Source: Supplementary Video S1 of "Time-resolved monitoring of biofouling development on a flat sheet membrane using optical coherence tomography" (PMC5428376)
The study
The authors use optical coherence tomography (OCT) to image a flat polysulfone ultrafiltration membrane (20 kDa cut-off) inside a working gravity-driven submerged membrane bioreactor. The reactor receives synthetic secondary wastewater effluent (COD 7.5 mg/L in this experiment), with a little activated sludge added at the start, at a constant pressure of 4.5 kPa. They compare the images with the permeate flux.

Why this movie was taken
It covers the early period of Experiment 1, from 12 to 42 h of filtration, at one fixed position during continuous operation. It is a single panel showing a cross-section (width by depth; scanned area 5.00 mm × 1.35 mm, possibly cropped here). No stain or contrast agent is used; OCT records backscattered light, and the colours appear to be a false-colour intensity scale. Speckle noise is expected, and only micrometre-sized particles are detectable. Scans are 10 min apart. The scale bar at lower right appears to read 100 µm. No clock is printed.

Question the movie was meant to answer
What, if anything, changes at the membrane surface during this period, where and when?

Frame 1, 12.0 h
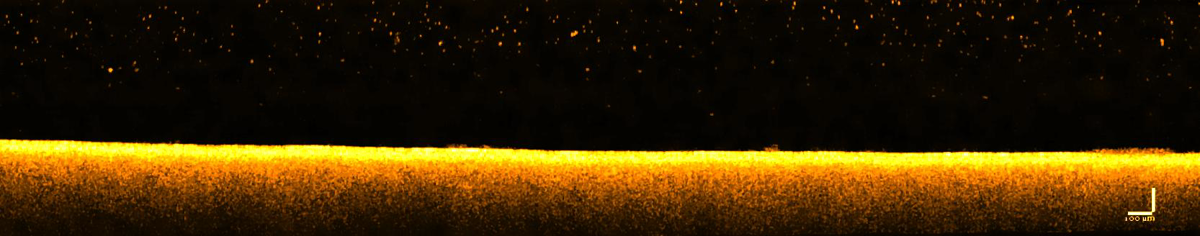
The system is a young biofouling community on a polysulfone ultrafiltration membrane. Gravity pressure drives effluent through 20 kDa pores that retain bacteria, sludge flocs and large biopolymers, so permeation carries these to the surface and holds them there. In other membrane bioreactors, attached cells then feed on the dissolved organic matter passing them, divide and secrete extracellular polymers, building a layer that adds resistance to flow. At a COD of only 7.5 mg/L, growth here is probably food-limited. The experiment asks when and where such deposits become visible, for comparison with flux.

After 12 h, the membrane is still mostly bare at OCT resolution. It backscatters strongly at its surface, and the signal fades with depth as light is lost inside the membrane. A low, rough deposit, roughly 20 µm high and 300 µm long, sits near one edge, with two smaller, thinner patches elsewhere, so fouling has begun locally rather than as a visible continuous layer. These patches could be settled sludge flocs, colonies growing in place, or both; one frame cannot separate them. Scattered cells or a thin conditioning film could cover the rest unseen. Specks in the water may be suspended particles, but speckle noise makes them unreliable evidence of supply.

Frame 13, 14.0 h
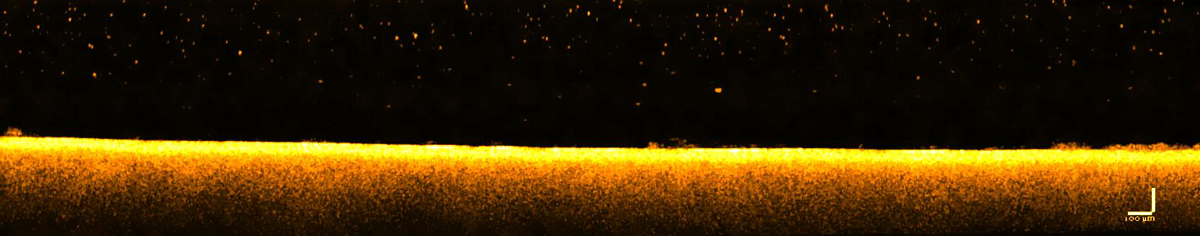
The community is gaining footholds patchily, and capture of material from the water probably contributes more than cell division. Beside the established deposit, a second patch appears faintly at about 13 h and builds over the next hour to roughly the same 20 µm height, leaving a nearly bare gap between them. The older deposit barely thickens but spreads thinly toward the nearby edge of the scan. Another clump appears at the opposite edge from about 13.7 h, and a loose, uneven one stands near mid-membrane only at 14 h.

Bacterial division alone would struggle to build such clumps in 20 to 60 min on this dilute feed. Permeation drag more likely pressed flocs onto the surface, or material crept into this single plane from alongside. Apparent losses need similar care. The two thin patches seen at 12 h fade over about 40 min, so they either detached or left the scanned slice. The membrane's own fine texture does not repeat from one scan to the next, and change of this kind is used elsewhere to measure motion across an OCT plane (PMC8884237), so the slice is probably slipping slightly. The deposits that stay in place through this are the securest footholds. Most of the membrane still carries no resolvable layer.

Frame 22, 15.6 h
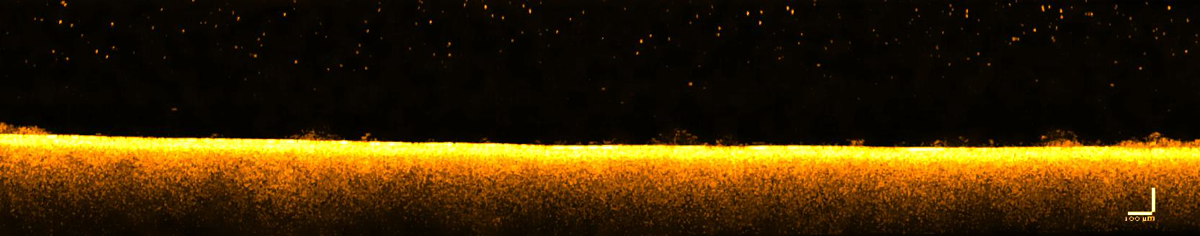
The fouling community is gaining more footholds and thickening some of them unevenly. The clump at the edge opposite the oldest deposit first grows into a compact mound about 40 µm high by 14.5 h. Between 14.7 and 15.1 h it gains a low apron along the membrane, nearly doubling its width to about 200 µm, and the apron then thickens into a second lobe. That step is too abrupt for division alone. Newly captured flocs lodging against the mound probably explain it, though slumping of weakly bound material or movement into the scan plane is possible, since the original mound lowers at the same time.

A new patch between that edge and mid-membrane persists from 14.4 h. Between mid-membrane and the second patch, a small clump builds to about 35–40 µm by 15.2 h and is already sinking at 15.6 h. The mid-membrane clump loses its compact part by 14.2 h and is lowest at 14.5 h, then a looser mound builds there. These losses fit reversible attachment, but the membrane's fine texture still changes between scans, so slight slippage of the slice could mimic some of them. Beside the oldest deposit, the second patch becomes taller and more open, reaching about 60 µm. Thin, bare-looking membrane still separates most patches, offering permeate lower-resistance paths, presumably.

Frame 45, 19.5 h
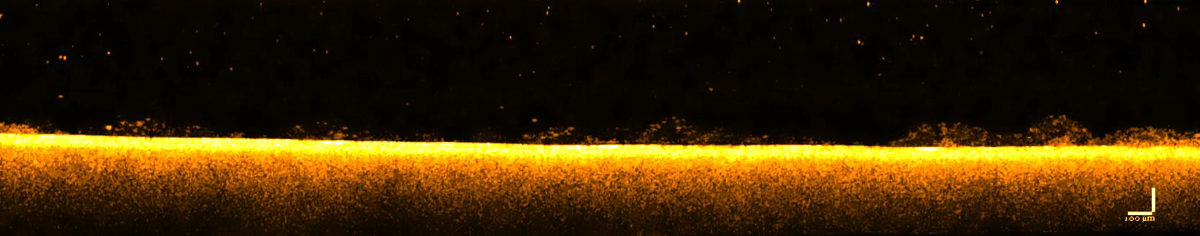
The community is now building loose, raised clusters as well as adding footholds. Beside the second patch, on the side away from the oldest deposit, a few specks become an open clump by 16.2 h, and it stands about 60–80 µm high by 16.9 h. A compact foot forms beneath it and stays in place to 19.5 h, so this deposit is firmly anchored. It then gains little height but fills out and spreads, and a thin, patchy layer crosses the gap toward the second patch, which has become the tallest mound.

The abrupt start suggests floc capture or material moving in along the membrane, though the scanned slice was probably still slipping until about 17 h. From then on the membrane's texture repeats between scans, so the slower filling is a real change in one place. It could mix continued capture with division and polymer secretion. The dark spaces inside may be water or hydrated polymer that scatters weakly.

Elsewhere, the mid-membrane mound shrinks to a few bright particles at 16.2 h, then re-forms wider. The opposite-edge mound loses height by 16.9 h, while a new, loose patch builds near it by 18.1 h. Accumulation therefore outweighs loss, although thin or apparently bare stretches remain.

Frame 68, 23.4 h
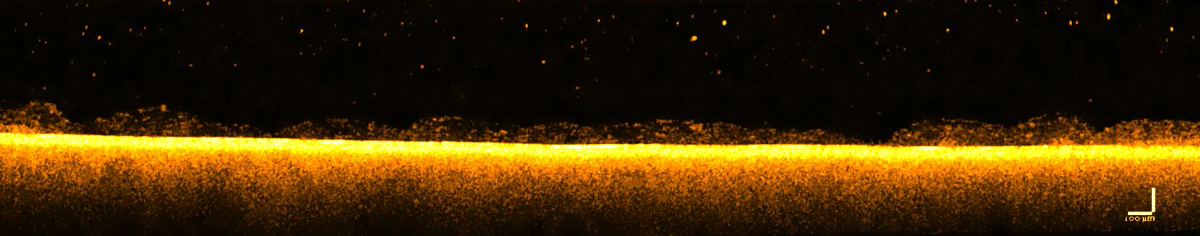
The community is shifting from isolated footholds to a nearly continuous biofilm, mostly by filling in sideways. Biofilm thicker than about 20 µm covers roughly 37% of the section at 19.5 h, 62% at 22.0 h and 81% at 23.4 h. Up to about 20.8 h, change is modest. Low clumps across the thinly covered mid-membrane are already touching by about 21.3 h, and by 22.0 h they form a rough, loose layer more than 1.5 mm long. The loose patch near the opposite edge also grows to about 75 µm by then. The second patch keeps its height but broadens, and by 23.4 h it merges with the anchored clump beside it. The oldest deposit thickens gradually, from roughly 60 to 90 µm, while the mound at the opposite edge rises quickly between 22.0 and 22.7 h.

Steady thickening could combine division, polymer secretion and continued capture. The quicker rise points more to captured flocs or sliding material, because the membrane's texture repeats between scans and the slice is therefore steady. Permeate diverted from thick mounds probably carries cells and food into open gaps, evening out the layer. Yet a narrow gap beside the anchored clump stays almost bare, so that feedback is incomplete or local detachment opposes it. The layer's dark interior suggests an open, hydrated structure, possibly still permeable; these images cannot show flux.

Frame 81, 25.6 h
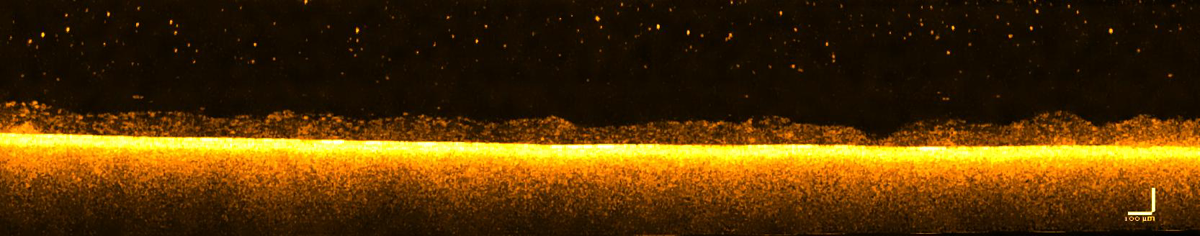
The community closes most of its remaining gaps and becomes a nearly continuous biofilm. The main step is quick: between 23.7 and 24.2 h, biofilm over the stretch next to the mid-membrane layer rises from about 45 to 80 µm. The last almost bare part, next to the patches near the opposite edge, starts to fill at 24.0 h and goes from about 5 to nearly 80 µm by 24.9 h. After that the layer gains little height, while the gap beside the opposite-edge mound fills more slowly, until about 25.2 h.

Low places gain far more than existing mounds, which fits permeate carrying cells and flocs toward thinly covered membrane. In nanofiltration, too, permeation increases the biofilm that develops (PMC8950030). The slice is steady, so the filling is real, but sideways spreading of soft, hydrated material could also level the layer. Closing a gap within about an hour is fast for division alone on this feed, so capture or redistribution probably leads, with secreted polymer perhaps holding it together. Scatterers also replace much of the dark space in the newly filled stretch by 25.2 h, suggesting denser packing there; the whole scan is brighter at 25.6 h, so that frame cannot be used for density.

The notch beside the anchored clump narrows and gains a thin covering but remains a low point, so levelling is incomplete.

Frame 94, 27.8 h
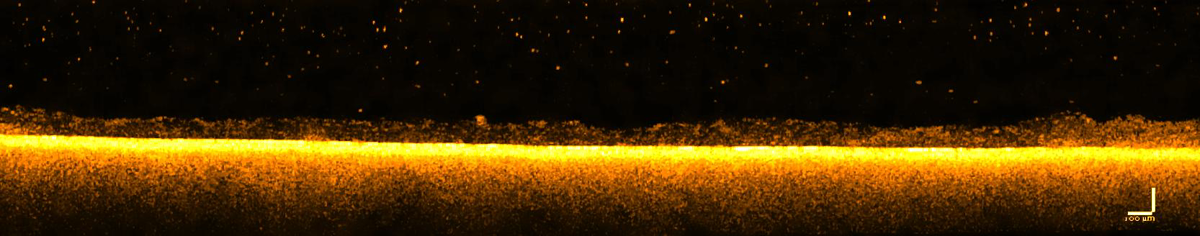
The community finishes covering this section of membrane, and from here its main visible change is partial levelling, with little gain in height. The notch beside the anchored clump stays low until about 26.6 h, then fills over the next hour or so, from a thin covering to perhaps 70 µm of loose biofilm. The dip between the second patch and the oldest deposit also fills. Meanwhile the tops of the mounds on either side gain almost nothing, and the opposite-edge mound flattens slightly as the compact foot beneath it becomes less distinct.

This is what permeate favouring the thinnest, least resistant places would do, but the fit is incomplete: the dip next to mid-membrane stays low throughout. Soft polymer creeping in from neighbouring mounds could contribute, and one cross-section cannot separate the two. From about 26.9 h the membrane's fine texture stops repeating between scans, so the slice is probably slipping again, and the end of the notch's filling and the fading of the foot may partly reflect a neighbouring slice. Stable average height suggests that capture and growth are roughly offset by loss, or by compression under permeate drag. The speckled interior still looks open, so full coverage need not mean the layer is impermeable. A bright clump on the layer's surface at 27.8 h may be a newly landed floc.

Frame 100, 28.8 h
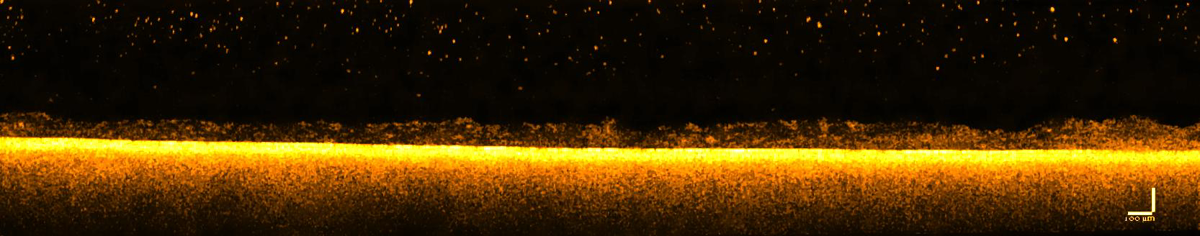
The community holds a continuous biofilm of roughly steady average thickness, though the half near the opposite edge is thinning slightly while the biofilm around the older deposits thickens. Capture and growth may be nearly balanced by loss or compression, but the slice is probably moving: the membrane's texture is unrelated from one scan to the next and the membrane is shifting relative to the scanner. Small local changes could therefore be neighbouring biofilm coming into view.

The clearest change is inside the opposite-edge mound. Its compact foot, still sitting on the membrane until about 28.3 h, is replaced by a dense patch about 50 µm farther inward at 28.4–28.6 h, and that is hardly distinguishable by 28.8 h. The mound top drops only slightly. The foot may have loosened, spread or been dragged along within soft polymer, but leaving this scan plane is at least as likely; decay of cells would probably be slower.

The clump on the surface at 27.8 h is gone from its place by 27.9 h, so it was not firmly captured, or only passed through this plane. A clump appears at 28.6 h on the rim of the shallow mid-membrane dip and still stands at 28.8 h; it may be a captured floc. The dip itself and others persist, so levelling remains incomplete.

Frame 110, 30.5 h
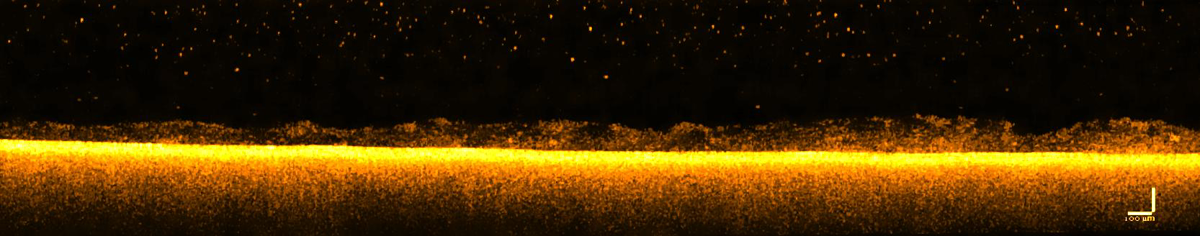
The biofilm stays continuous but appears more uneven in this section. In the part nearest the thicker edge mound, the biofilm shoulder facing that mound rises from about 80 to 120 µm, mostly after 29.3 h, while the valley between them stays near 60–70 µm. The valley becomes sharper by 30.0 h and shifts roughly 100 µm toward the mound, whose facing slope retreats. Elsewhere, rounded humps and dips replace a flatter surface, and the clump seen in the mid-membrane dip's rim at 28.8 h persists to about 29.3 h, then merges into a low crest.

A rule that permeate simply fills the lowest places does not fit: here the shoulder gains while the valley does not. Soft, polymer-bound material may slide or contract into humps, perhaps with flocs caught on raised surfaces; uneven growth or local erosion are also possible. However, the membrane's texture still changes completely between scans, so the slice itself is probably moving sideways. A steady march of a valley along the membrane is just what a slice crossing an oblique groove would show, so sliding cannot be claimed. The raised shoulder still looks speckled and open, suggesting loose biofilm.

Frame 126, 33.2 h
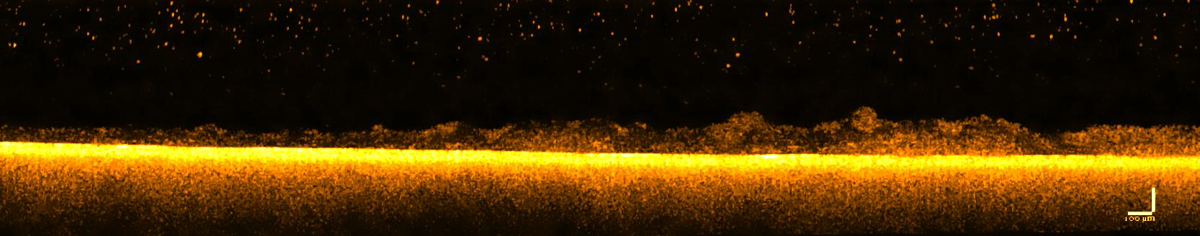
The biofilm in this section becomes more uneven, with thinner stretches and tall, rounded heaps, but with little change in its average thickness. In the half farther from the thicker edge mound, it thins from roughly 65 to 50 µm; a nearly bare notch opens there at about 31.0 h and low stretches persist. The shoulder facing the edge mound gains over the same hours, from about 110 to 135 µm. Net detachment is therefore not shown. Redistribution could explain the exchange, but so could the slice drifting onto differently built biofilm, since the membrane's texture still changes completely between scans. Internal dark spaces become clearer around 32 h, suggesting weakly scattering water or hydrated polymer beneath a more particle-rich surface.

The fastest change comes after 32.7 h: two humps rise on the side of mid-membrane nearer the edge mound. One reaches about 190 µm over half an hour as a rounded, dense body; the other jumps from about 100 to 170 µm within a single 10 min interval. Division cannot explain this. Soft biofilm may have buckled, slid or rolled up, a large floc may have been captured, or the humps may have entered the slice from alongside. The valley beside the edge mound deepens to about 50 µm by 31–32 h, then partly recovers by 33.2 h.

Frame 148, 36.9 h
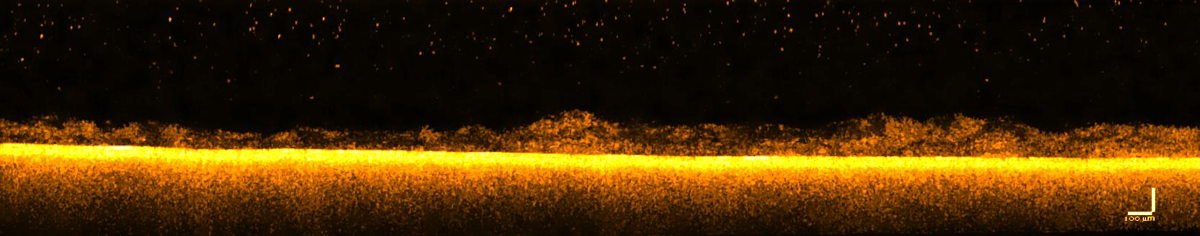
The biofilm now gains thickness overall, from an average of about 90 to nearly 100 µm, while its surface keeps changing. The two tall humps of 33.2 h do not last: the one nearer mid-membrane drops from about 170 to 125 µm by 33.5 h, and the other sinks into the broad mound beside it by about 34.4 h. A clump in the thinner half grows to about 165 µm at 34.7 h, shrinks by 35.1 h and is lost by 35.6 h. Such heaps may slump or detach, but the slice was probably still slipping until about 34 h and only partly steadied afterwards, so passage through the plane remains as likely.

Other gains last. Near the far edge of the thinner half, a second clump swells at 34.7 h and spreads into a lasting mound, and biofilm there thickens from about 50 to 85 µm, mostly by 35.5 h. The valley beside the thicker edge mound refills gradually, from about 60 to 95 µm by 36.9 h, so levelling by permeate flow may still operate locally. The mid-membrane mound does the opposite: after 35.1 h it grows from about 130 to 170 µm while its flank stays low. Scatterers replace dark pockets near its top, suggesting that loose biofilm contracted or was gathered there, with floc capture possible; division alone seems too slow.

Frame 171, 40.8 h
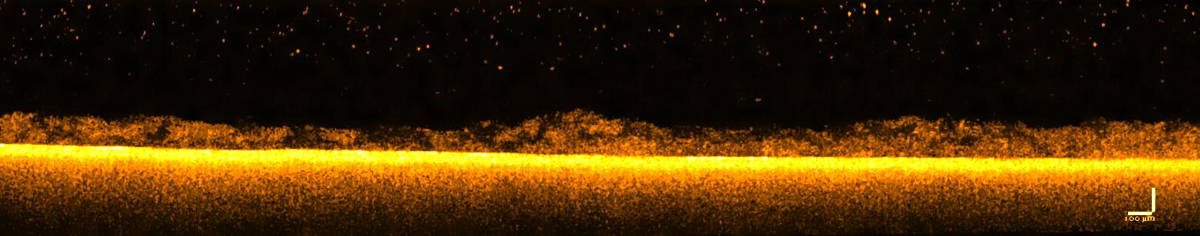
The biofilm is thickening again, to an average of about 110 µm, mostly in the half that had been thin, and it now roofs over open spaces as well as filling them. Near the far edge of that half, two clumps flank a poorly scattering cleft at 36.9 h. Material bridges it thinly at 37.3–37.8 h, but it is open again at 37.9 h, so the first bridge was weak or moved out of plane. By about 40.0 h a roof has formed, and at 40.8 h it covers a pocket about 80 µm across.

A second, larger pocket forms nearer mid-membrane. By 38.6 h a thin, dense arch spans a dark space about 120 µm wide and 75 µm high; it opens again at about 39.3 h and closes by 39.6 h, and the space beneath remains weakly scattering at 40.8 h. Between the two pockets, biofilm thickens from about 60 to 100 µm.

Floc capture and soft shoulders leaning together may close the clefts, with division and polymer secretion contributing over these hours. The pockets may hold water or weakly scattering polymer, so coverage does not mean solid packing.

The mid-membrane mound broadens with little net height gain and the large mound toward the thicker edge becomes smoother, so local levelling has resumed after the heaping.

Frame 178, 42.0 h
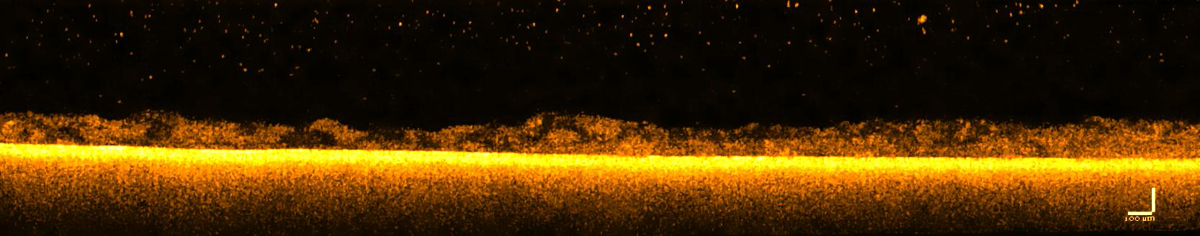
The biofilm keeps its full cover while its soft upper part goes on rearranging; its average thickness, near 115 µm, rises only slightly. In the thinner half, the surface above the larger roofed pocket swells from 41.2 h. By 42.0 h a rounded, dense cap about 50–60 µm thick arches to about 125 µm over a weakly scattering space roughly 200 µm wide, with thinner biofilm left between it and the mid-membrane mound. The community has thus raised or gained a roof rather than packed a solid clump. That is too quick for division. Soft biofilm may have bulged or gathered there, a floc may have been captured, or a taller part of the arch moved into this plane; a large aggregate in the water at 42.0 h at least shows that flocs are still available.

The mounds do the reverse: the mid-membrane mound and the large mound toward the thicker edge each lose perhaps 15–20 µm at the crest, probably by settling, compression or slight erosion, while dark pockets persist inside.

Over these 30 h, local patches have become a continuous but open biofilm that is at its thickest at the end. Its effect on flux cannot be read from these images.

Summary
Gravity drives dilute effluent through a membrane whose pores retain cells and flocs. Attached bacteria presumably divide and secrete binding polymers, while detachment and compression oppose build-up. At 12 h the membrane was mostly bare, with a low deposit near one edge and two small patches that soon faded. From 13 to 19.5 h the community gained footholds, often within an hour, which suggests floc capture more than division; some were lost, others stayed anchored. Between 21 and 25 h patches merged, and by 27.8 h the last notch had filled, leaving a loose biofilm mostly 60–100 µm thick. Average thickness then stayed near 75–90 µm until about 33 h while the section became uneven: half of it thinned, a nearly bare notch opened at 31.0 h, and humps reached 170–190 µm by 33.2 h, then sank. Growth resumed, and the average reached about 115–120 µm by 42.0 h, the thickest of the movie, with two dark pockets roofed over.

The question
The movie answers this partly. It clearly shows scattered deposits at 12.0 h, separate clumps at 19.5 h (about 37% cover), continuous biofilm by 27.8 h, uneven heaps at 33.2 h and thicker, uneven cover at 42.0 h. Growth began as local patches, mostly toward the two edges, and mid-membrane filled later, at 21–25 h. The membrane surface is too bright in the display to reveal change there; deeper in the membrane the signal dims slightly after about 29 h, as expected beneath thicker biofilm. OCT could miss pore blocking or a thin film.

How far one fixed place was followed varies. The membrane's texture repeats between scans from about 17 to 26.5 h, so the merging is secure. It does not repeat before 17 h or between 27 and 34 h, and repeats only partly afterwards. The slice was then probably slipping, and some apparent losses, sliding and heaping may be neighbouring biofilm. One plane also cannot represent the whole membrane, and flux effects need the separate permeate record.

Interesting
First, low gaps filled faster than mounds grew, one rising from about 5 to 80 µm within an hour (23.9–24.9 h) in a steady slice. Permeate may direct cells and flocs to low-resistance places, although one dip and a later valley did not fill. I am fairly sure of the early pattern, less of the cause. Test: stop permeation while keeping feed, add fluorescent beads and map where they land.

Second, one hump appeared within a single 10 min interval and sank within half an hour (33.0–33.5 h). Biofilm may have buckled or rolled up, or the hump may have passed through a slipping slice. I am sure division is not the cause, and unsure between the others. Test: fast three-dimensional OCT with beads fixed to the membrane and embedded in biofilm, with and without polymer-degrading enzymes.

Third, biofilm roofed two dark pockets between 38 and 42 h. They may be water-filled cavities that ease permeation or shelter grazers, or weakly scattering polymer. Grazers are plausible because gravity-driven membrane biofilms almost without metazoans are smooth and homogeneous (cited in PMC4219780), but none is visible here and I am unsure. Test: confocal imaging with cell and polymer stains, tracer flow and microscopy for protozoa or worms.

